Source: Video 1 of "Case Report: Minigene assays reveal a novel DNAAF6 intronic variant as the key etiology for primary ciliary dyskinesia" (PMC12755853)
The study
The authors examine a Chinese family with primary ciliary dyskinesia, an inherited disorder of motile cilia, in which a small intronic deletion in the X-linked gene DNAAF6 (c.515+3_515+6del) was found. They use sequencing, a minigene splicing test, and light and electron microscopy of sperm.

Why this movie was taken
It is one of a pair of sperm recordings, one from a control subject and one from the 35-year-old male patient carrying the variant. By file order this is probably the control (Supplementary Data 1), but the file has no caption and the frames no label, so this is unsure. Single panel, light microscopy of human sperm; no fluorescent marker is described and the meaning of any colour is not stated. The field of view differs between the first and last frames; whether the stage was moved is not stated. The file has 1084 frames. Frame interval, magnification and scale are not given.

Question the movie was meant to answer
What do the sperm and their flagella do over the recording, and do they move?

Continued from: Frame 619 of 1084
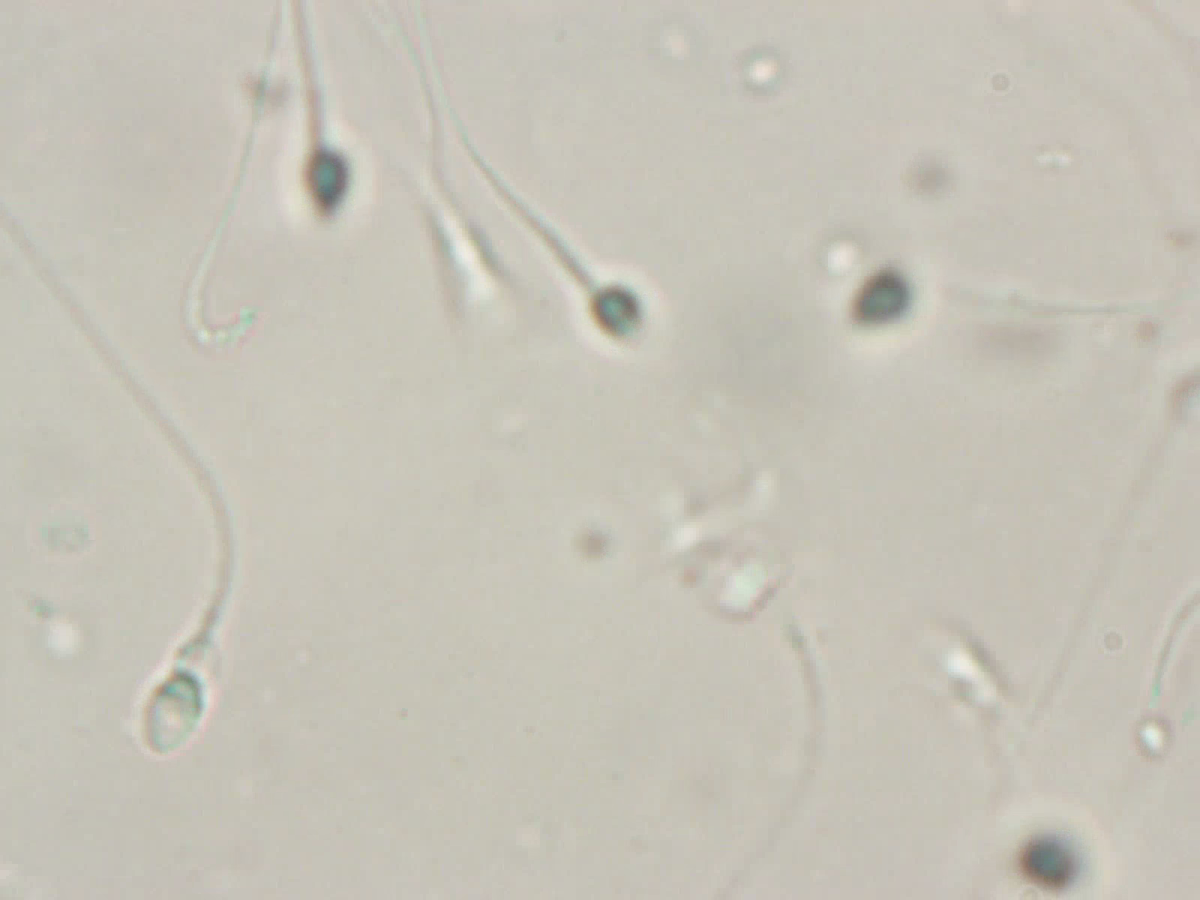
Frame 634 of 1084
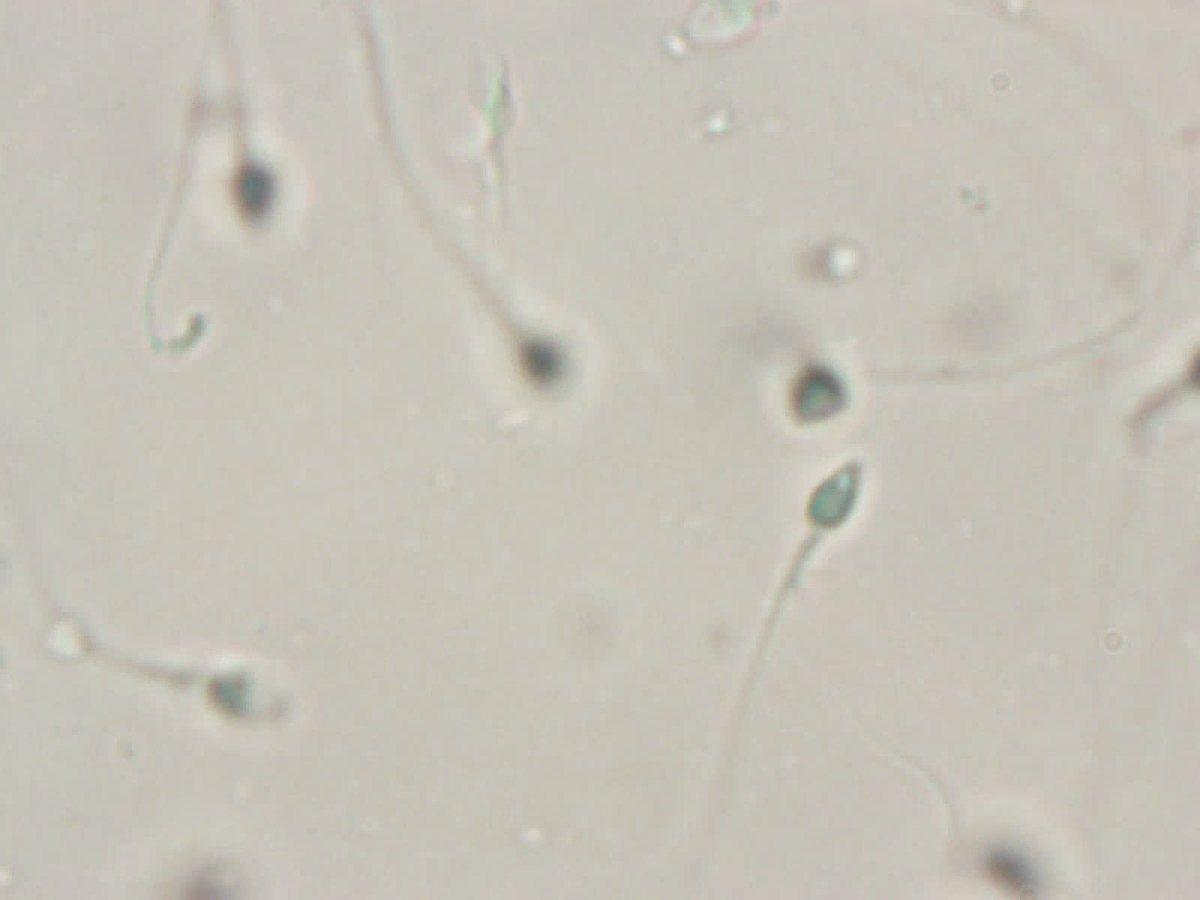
The large-headed sperm at the left has swung again, which makes active bending of its flagellum more likely than a chance wake. It keeps its usual pose for most of the interval, then its head is thrown aside and still lies there one view later. The proximal tail now curves the opposite way, as expected if dyneins on opposite sides of the axoneme dominate in turn. The motion looks intermittent and gives no net travel; perhaps the tail or the material at its neck is snagged.

The lower central sperm now gives clearer evidence of slow progressive swimming. Its tail goes from bowed to one side to trailing nearly straight, and its head advances unevenly, pausing midway, while the right-hand drifter moves the opposite way. Its changing brightness is mainly a focus effect.

That drifter briefly shows a curled structure at the neck, perhaps retained cytoplasm or a bent proximal tail. The hooked tail still drifts unchanged. Another sperm runs down from the upper field past the central cells in long, even steps (619–625), clearly propelling itself. Mixed motility persists, still favouring the control without identifying the donor.

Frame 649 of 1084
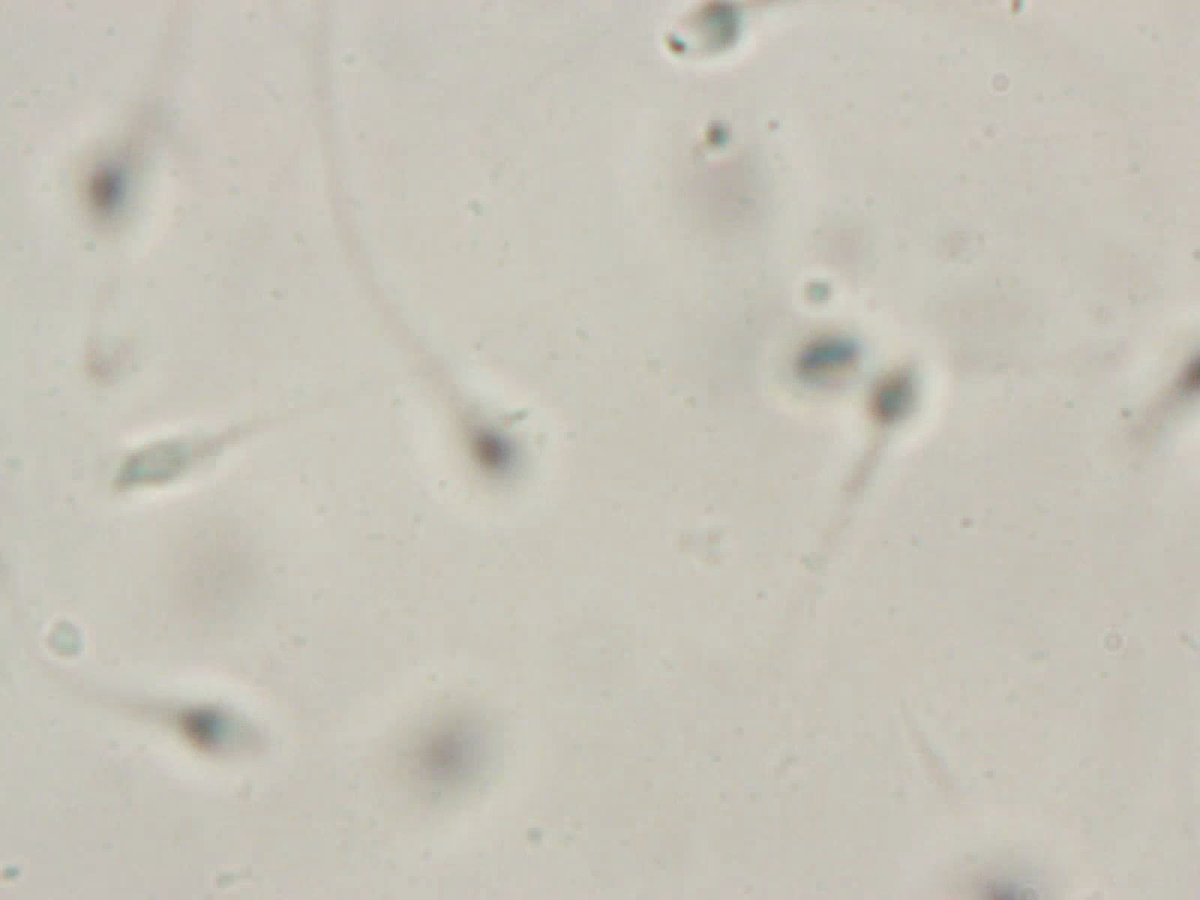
Fast, slow and passive sperm now share the field, and one fast swimmer gives an especially long track. It enters at the upper right and crosses most of the field on a nearly straight diagonal, reaching the space between the hooked tail and the large-headed sperm with its head leading and tail trailing. A second, defocused sperm advances along the lower field while its head zigzags across its path. That yaw fits reaction to dynein-driven flagellar bends, though the beat itself remains undersampled.

The lower central sperm first slips back slightly, then swings its tail aside, straightens it again and brings its head up beside that of the round-headed drifter, so a slow swimmer has reached a passive neighbour under its own power. The large-headed sperm holds its new pose without swinging again, consistent with intermittent activity.

The round-headed drifter's neck curl returns whenever focus allows, so it is a lasting structure, probably a folded proximal tail or retained cytoplasm. The hook also persists. Sustained swimming still favours the control, without establishing the donor.

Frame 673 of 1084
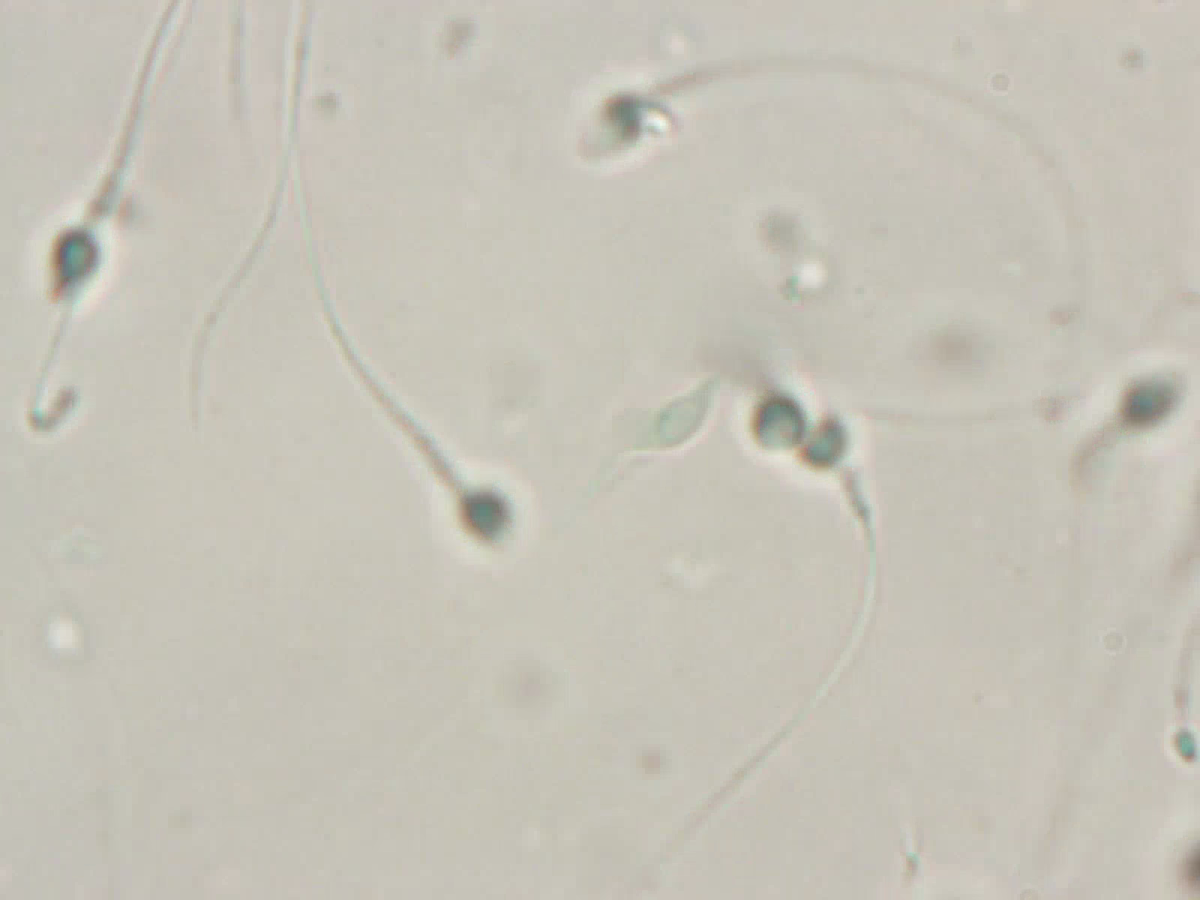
One more sperm is swimming by itself, taking a different route from its drifting neighbours. It starts in the lower field, turns up past the head of the central long-tailed sperm and arrives beside the central pair. Its head leads, its tail trails, and its steps are uneven, while its neighbours creep the opposite way. Dynein-driven bending explains this better than flow, provided the defocused views show one cell. The large-headed sperm also moves at last: its head swings round to point down with the tail straight behind, swings again, and leaves through the lower edge (651–661), so its long-paused flagellum was still able to bend.

The central pair now lies nearly head to head: the slow swimmer from below and the drifter with the neck curl. The swimmer shifts slightly away from its partner and returns, and its nearly straight tail becomes strongly bowed. Renewed bending without net advance suggests weak activity, perhaps against loose head contact. Both heads change focus together, so they are probably close in depth, but adhesion is unproven.

The sperm above them moves in and then almost stalls with its broad tail arch largely unchanged, and the hooked tail also keeps its shape; both are probably passive. Mixed motility persists, with the donor still unidentified.

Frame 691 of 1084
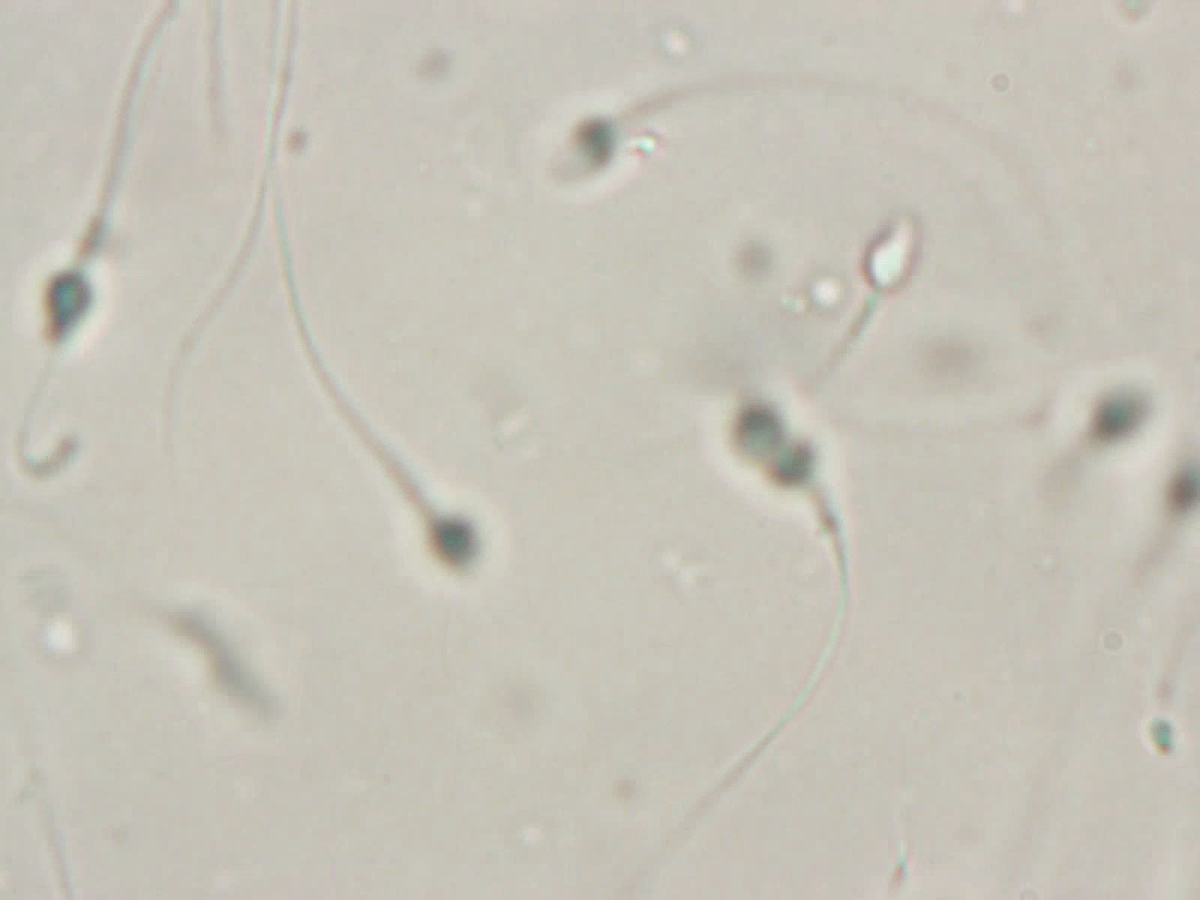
The sperm passing the central pair is swimming, and it probably rolls as it goes. It continues the track from the last note, clearing the pair and moving away head-first while its neighbours creep the opposite way. Its flattened head looks narrow and pointed, then broad and oval, and its heading swings from side to side. In other work, human sperm yaw and roll because the beat is not confined to one plane. Sampling is too coarse to measure either rhythm here.

A second, defocused sperm enters past the hooked tail. As it passes, the tail is pushed aside, then returns with a wider hook. Contact or wake probably moved it, so the hook is flexible rather than rigid, still without evidence of its own beating.

The central pair stays head to head and drifts together with its tail still bowed. This favours adhesion and weakens my reading of that bend as renewed activity. Motility remains mixed, donor unidentified.

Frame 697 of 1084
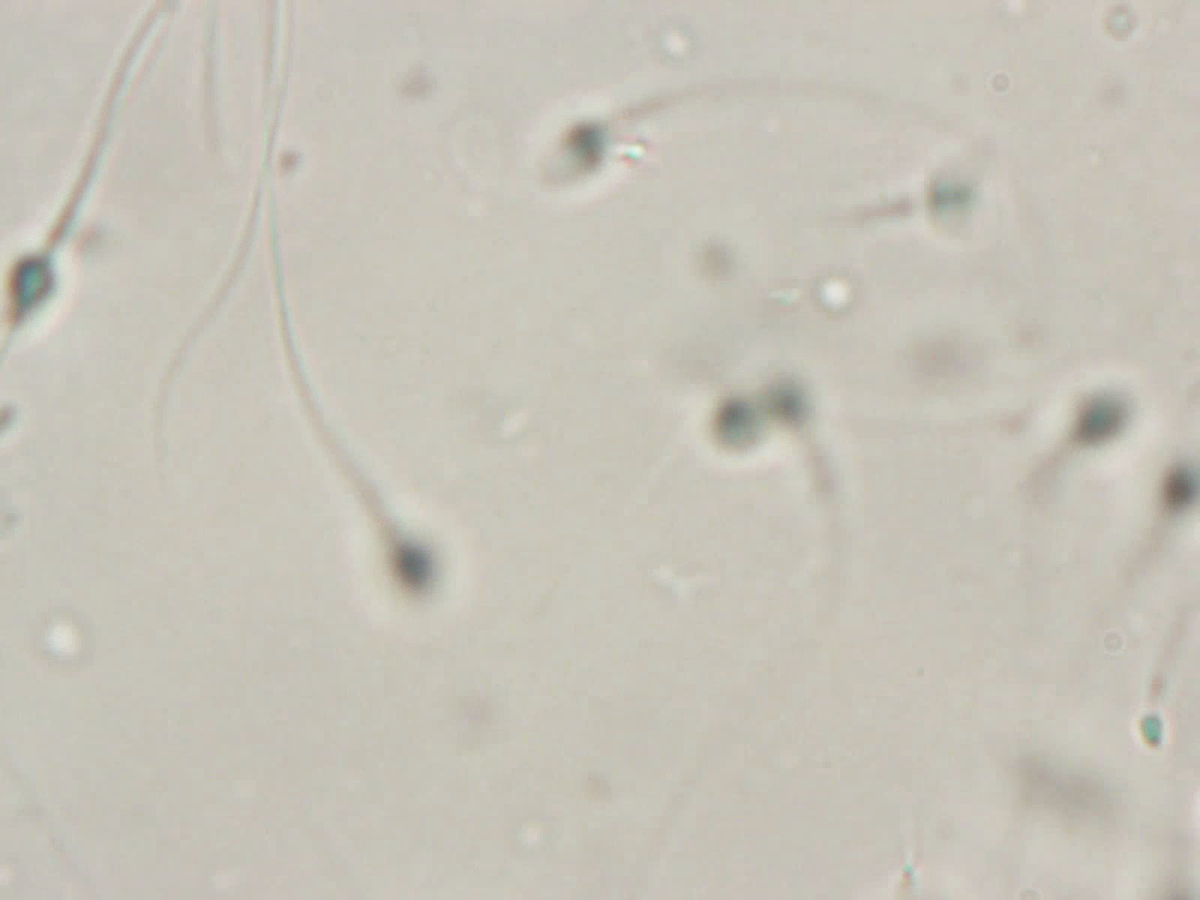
One sperm of the central pair is probably beating its own flagellum while its head stays beside its partner's. Its proximal tail swings from one side to the other and back, straightening in between, and its head moves around to lie level with and then slightly beyond the other head, which shifts only with the drift. I therefore withdraw my doubt last time about active bending here. Head contact or weak adhesion would turn the dynein-driven beat into pivoting rather than travel.

The sperm past the pair no longer progresses steadily. Its head moves forward, falls back to one side, then turns with its tail trailing across its earlier path, again alternating narrow and broad profiles. This fits yaw and rolling, perhaps with turning.

The defocused swimmer leaves head-first through the lower edge. The long-tailed sperm and the others still drift, the former's head moving farther than its tail, probably by passive pivoting. The hook swings mostly out of view, so its behaviour cannot be judged. Motility remains mixed, donor unidentified.

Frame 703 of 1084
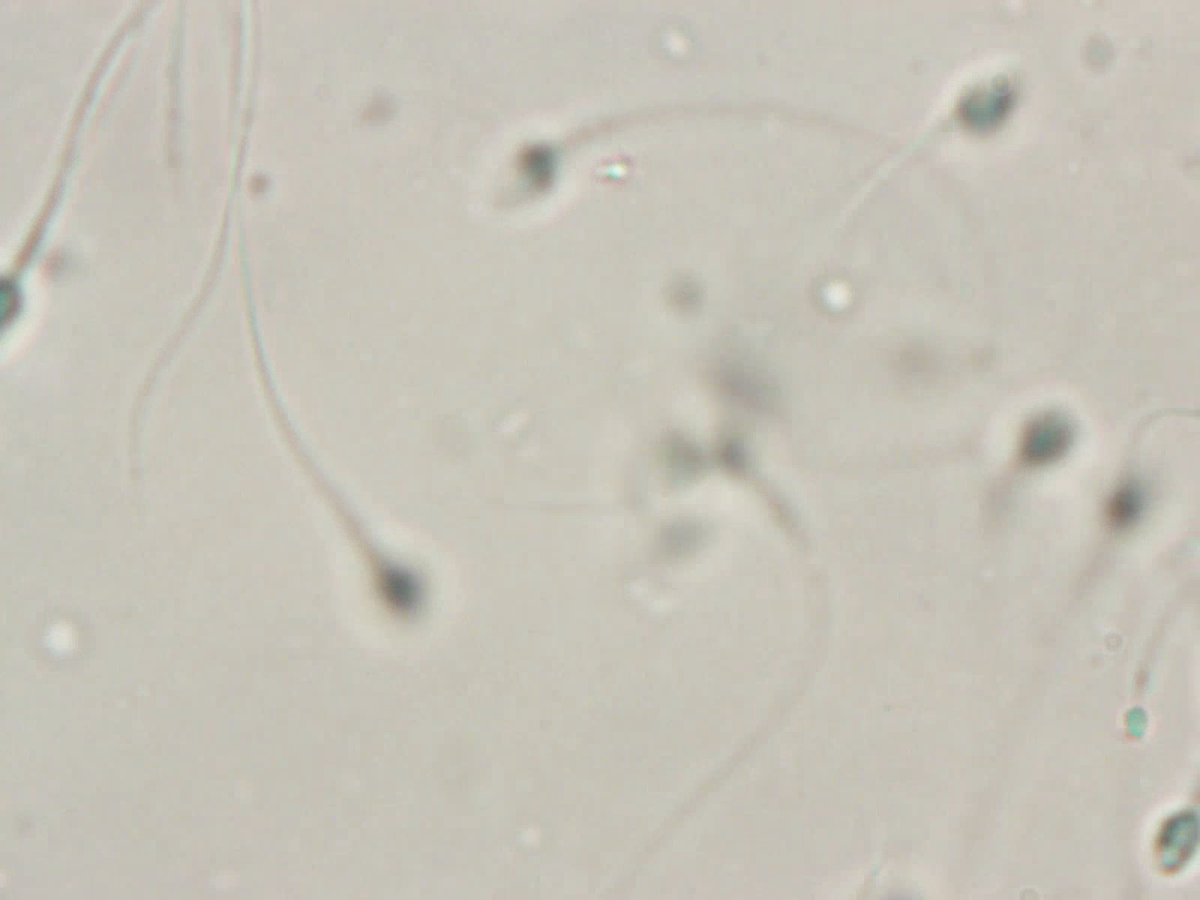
Two more sperm are almost certainly swimming, on converging courses. One defocused head runs from the lower right on a nearly straight diagonal, in even steps, until it lies just above the central pair. Another enters from the lower edge and reaches the pair's other side, with a thin tail probably trailing behind it. Neighbours drift only slightly, so dynein-driven beating is the best explanation. The doubled head midway along the second track probably shows one cell at two instants.

The rolling sperm swings its tail round, turns onto a new heading and moves off head-first. Its head goes from broad to narrow to broad again, so it has resumed progress after its stall, still yawing and probably rolling.

The pair stays joined. The tethered cell's tail swings outward once, then holds a strong bow, so its beat is probably intermittent. The arched sperm keeps its curve and drifts while a nearby bright particle stays put, which fits flow rather than stage movement. Motility remains mixed, donor unidentified.

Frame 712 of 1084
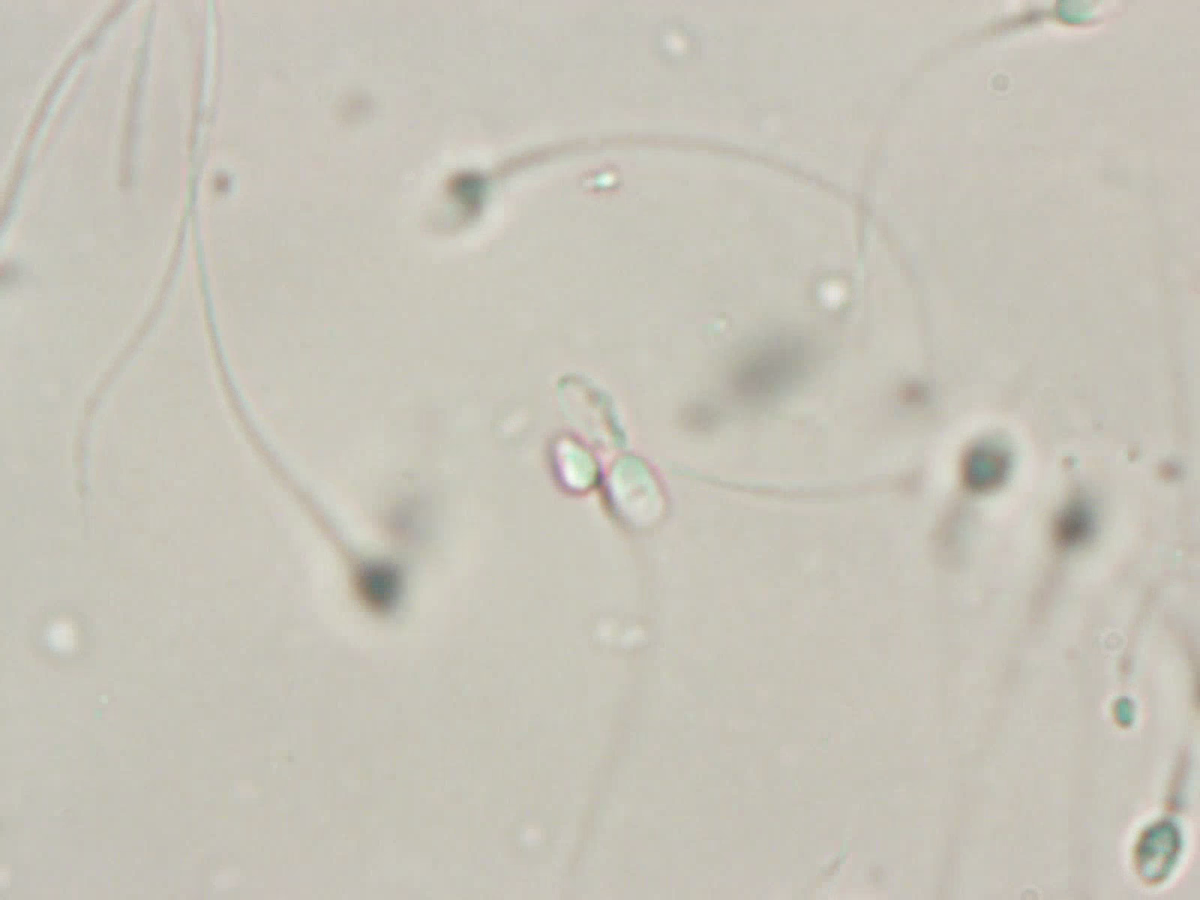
Several sperm are now clearly making headway on different routes, best explained by dynein-driven beating. The two that converged on the central pair pass it and separate, one going up past the arched sperm's head, the other up and to the right. Two more enter, one running diagonally down from the upper right and one up from the lower edge past the long-tailed sperm's head. Their neighbours only creep and a bright particle stays put, so shared flow cannot explain these tracks.

The rolling sperm reaches the upper edge unevenly. Its head alternates between narrow and broad, and its tail goes from nearly straight to strongly curved as it turns, supporting continued bending.

Sharper focus shows the pair's heads touching side by side, with one tail probably passing beneath the partner, so crossing or entanglement may help tether them. That tail loses its bow and straightens while its narrow head broadens, fitting active bending with rotation. The loop above the partner is probably folded tail or retained cytoplasm. The arched sperm drifts passively. Motility remains mixed, donor unidentified.

